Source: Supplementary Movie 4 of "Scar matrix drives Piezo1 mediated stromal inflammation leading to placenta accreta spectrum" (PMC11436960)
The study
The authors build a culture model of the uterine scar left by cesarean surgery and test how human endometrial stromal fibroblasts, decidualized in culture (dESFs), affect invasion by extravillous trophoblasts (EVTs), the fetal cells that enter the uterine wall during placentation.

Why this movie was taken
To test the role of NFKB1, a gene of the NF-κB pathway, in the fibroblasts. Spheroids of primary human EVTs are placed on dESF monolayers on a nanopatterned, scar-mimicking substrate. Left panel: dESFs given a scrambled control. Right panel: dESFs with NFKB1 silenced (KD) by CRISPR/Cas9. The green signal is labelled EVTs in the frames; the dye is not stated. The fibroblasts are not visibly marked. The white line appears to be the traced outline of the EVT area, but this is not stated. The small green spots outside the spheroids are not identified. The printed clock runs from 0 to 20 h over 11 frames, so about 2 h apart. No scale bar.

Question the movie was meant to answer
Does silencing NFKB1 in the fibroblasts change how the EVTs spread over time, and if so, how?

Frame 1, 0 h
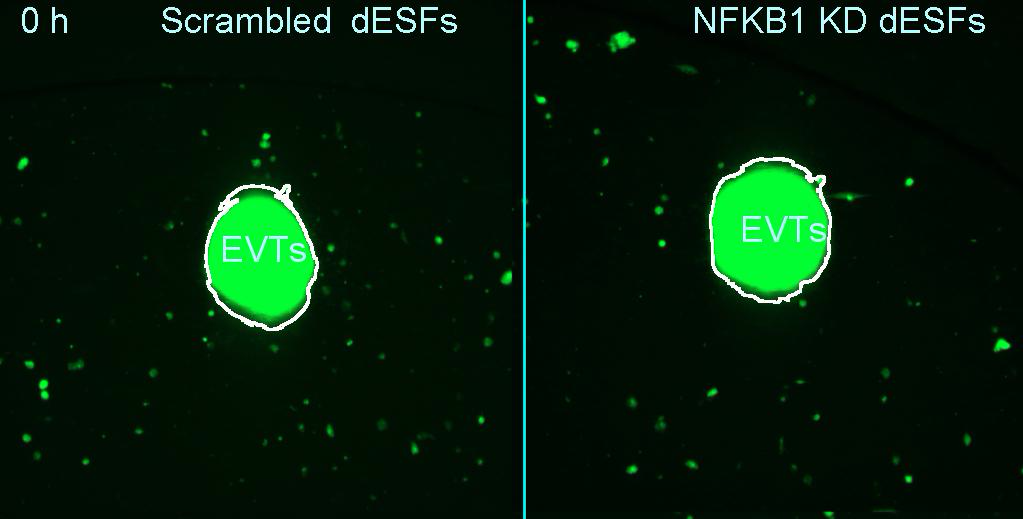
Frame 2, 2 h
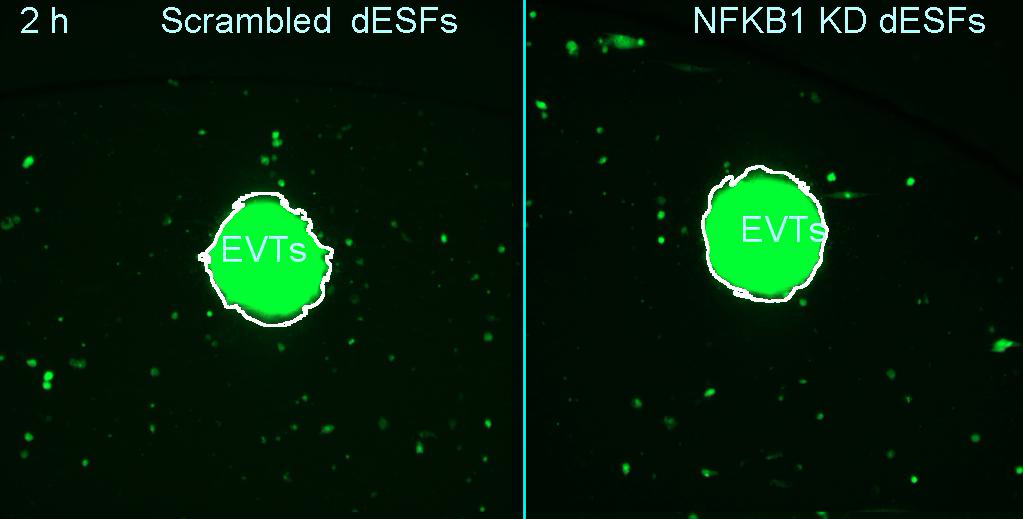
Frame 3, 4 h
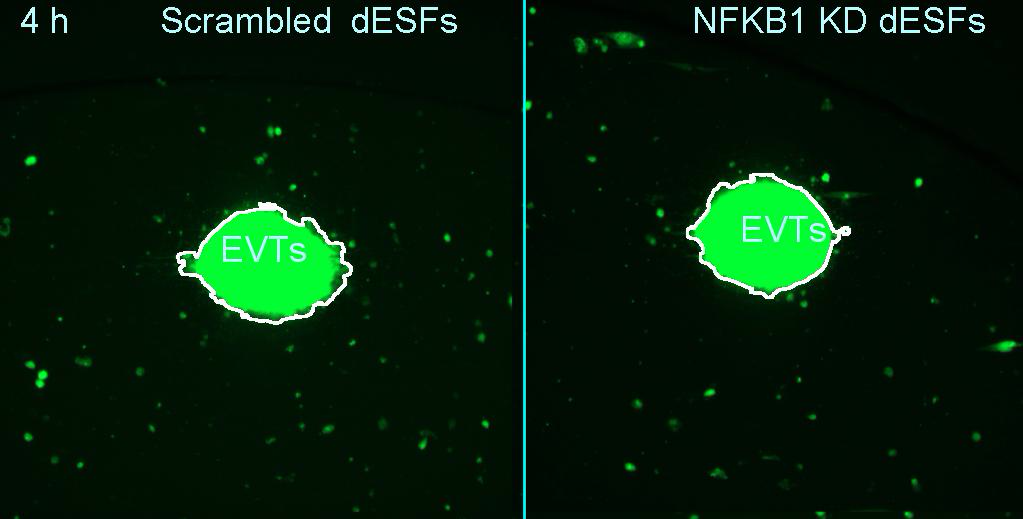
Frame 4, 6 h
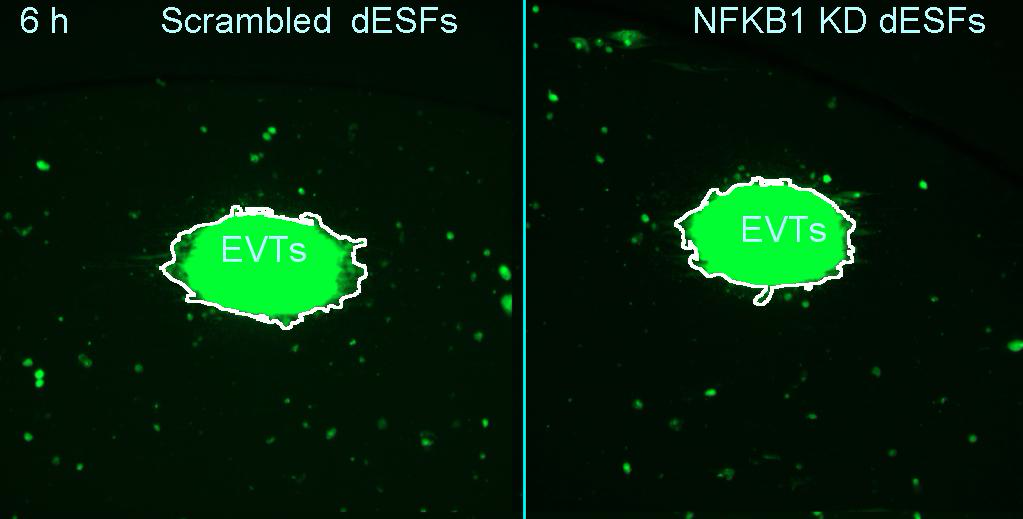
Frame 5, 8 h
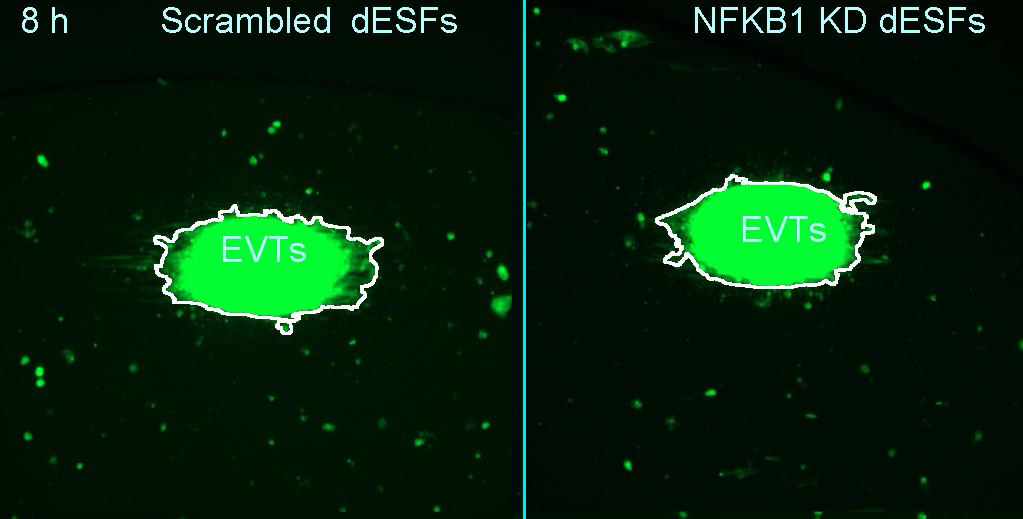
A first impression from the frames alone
The spheroid flank retreats and leaves a lasting speckled footprint. Seen: before fringes appear, the control EVT mass gives up ground across the future short axis between 0 and 6 h. Almost all of this loss is at one long side, while the opposite side stays roughly in place. The knockdown spheroid draws in more evenly from both sides. From about 4 to 6 h fine specks fill the vacated control band. They stay there to 20 h, while the poles advance elsewhere. The specks sit where the rim was at 0 h, so they look like material deposited during retreat and not cells migrating out. Inference: EVTs may leave retraction fibres, migrasome-like bodies, torn membrane or single adherent cells on the fibroblasts. The flank would then be an actively detaching rear and the poles its fronts. This also means area at early times mixes spreading with detachment. If NFKB1 loss changes adhesion, it could lower early area gain through more retreat and not less advance.

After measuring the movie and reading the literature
Trophoblast balls narrow sideways while lengthening along grooves
In six of six films of placental cell balls on grooved, scar-like fibroblast layers, the ball lost 12 to 27% of its width in the first 6 hours while lengthening, whether or not a fibroblast gene was silenced, and the faint specks beside it also arose on ground it never covered, so they are not shown to be a footprint.

Two tests the footprint claim needs cannot be run: seeing beneath the saturated spheroid at 0 h, and identifying the specks. A third, that specks be confined to ground the flank left, came out against it.

What is seen is a change of shape. In the Movie 4 control the upper flank gives up 24 px in 6 h and the lower 5 px; width falls to 0.79 and stays near there. Tracked spots above and below shift 2-6 px vertically, so drift is not the cause. The same narrowing occurs in 6 of 6 spheroids of Movies 4, 7 and 12, to 0.73-0.88 of the starting width at 6 h. The retreating side varies: mostly upper in four, about even in one, lower in one. NFKB1 knockdown, 21 and 7 px, is not clearly more even than its control. Movie 2, with another cell type, does not elongate, but its width depends on threshold and it is a poor negative control.

The specks are real, and they do appear in the vacated band. They also appear in flank ground never covered, in 6 of 6 panels, where in the Movie 4 control most injected specks would have been found at 0 h. Against this, the vacated band is richer than matched outside ground in 7 of 10 usable bands, equal in one and poorer in two; pooled, 3.0 against 2.1 maxima per 1000 px, with repeat counting. Below MAFG knockdown the specks are almost confined to it. A deposited or unmasked share therefore stays open, at about 20% each. Fixed-position correlation from 6 to 20 h is only 0.31, so the lasting thing is the band more than each speck.

The best explanation, inferred, is that an overhanging spheroid flattens and is redistributed along the grooves while a sparse fringe forms at its edge. Area is flat or falling at 2 h in 6 of 6. Halo decay is confounded and is not used.

The idea that NFKB1 loss works through more retreat finds no support: at 6 h widths are 0.79, 0.73, 0.81 in controls and 0.81, 0.80, 0.88 in knockdowns, but lengths are 1.75, 1.72, 1.82 and 1.42, 1.30, 1.19. There is one spheroid per panel, so this is descriptive.

Figs 2F, 4C and 7J plot only area ratio. Faster movement along grooves and slower across them is known for single cells. What is left is a modest new case, and a caution that early area mixes narrowing with advance.

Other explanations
1. Retraction fibres, migrasome-like bodies or torn membrane left by the flank, as a main source of the vacated-band specks: about 20%. For: richer vacated band in 7 of 10, MAFG KD bottom 2.0 v 0.1, pattern lasting between frames. Against: new specks in never-covered ground 6 of 6; 0.7 per 1000 px in the Movie 12 control, which retreated 26 px. Test missing: high magnification and markers.
2. Specks present beneath the saturated spheroid and unmasked: about 20% for the vacated band. For: it would also enrich that band; free spots are everywhere at 0 h. Against: far density is 0.2-0.7 per 1000 px. Cannot be tested.
3. Dye or fragments taken up by fibroblasts and carried along grooves: about 15%. For: some bright spots move mainly along the grooves (x 256 to 214, y 162 to 156). Against: no fibroblast marker.
4. Drift, tracing or halo artefact as the sole cause of narrowing: under 10%. Both-edge width falls in 6 of 6, which translation cannot give; blur in the 0 h outline may exaggerate it, and translation may explain the one-sidedness.
5. NFKB1 loss lowers early area mainly through more retreat: under 5%. Width at 6 h 0.79/0.73/0.81 in 3 controls, 0.81/0.80/0.88 in 3 knockdowns (NFKB1 0.81); central length 1.75/1.72/1.82 against 1.42/1.30/1.19, no overlap. For NFKB1 itself this is one pair, and by 20 h its width is somewhat less than its control's (0.75 v 0.80).

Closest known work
Nearest opened: PMC6155084 (passages): single melanoma cells on nano-grooves move about 2-fold faster along grooves than on flat, and slower across them than on flat. Same directional bias; left as new is only that whole EVT spheroids on aligned fibroblasts lose width before net spreading.
PMC13768457 (passages): compaction of peripheral aggregates before invasion, 9 of 9 spheroids that had them, breast cancer cells in gel. Same order; no grooves.
PMC11436960 (source, passages opened): same spheroids, total area only.
PMC5394287 (search listing only): contact guidance. PMC9786993, PMC7617726 (listings only): migrasomes on retraction fibres, which would fit a footprint but are not shown here.
My searches found no paper on a spheroid narrowing across grooves, but the wetting searches returned no useful cell-aggregate paper, so this is a weak negative.

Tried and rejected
Panel registration by phase or block correlation: unreliable, replaced by tracked spots. Saturated-core outline: fails on fragmenting late spheroids. Tip-to-tip length: finger-sensitive, replaced by central 41 rows and columns. Halo decay as evidence of flattening: dropped as confounded by edge withdrawal. Speck motion in the never-covered strip: shifts jump between -12 and +7 px, uninterpretable. Speck size: not separable from free spots. Movie 2 as negative control: threshold-dependent. More retreat as cause of the knockdown effect: rejected. My earlier '0.90-1.00 at 2 h' was wrong; the values are 0.92-1.00.

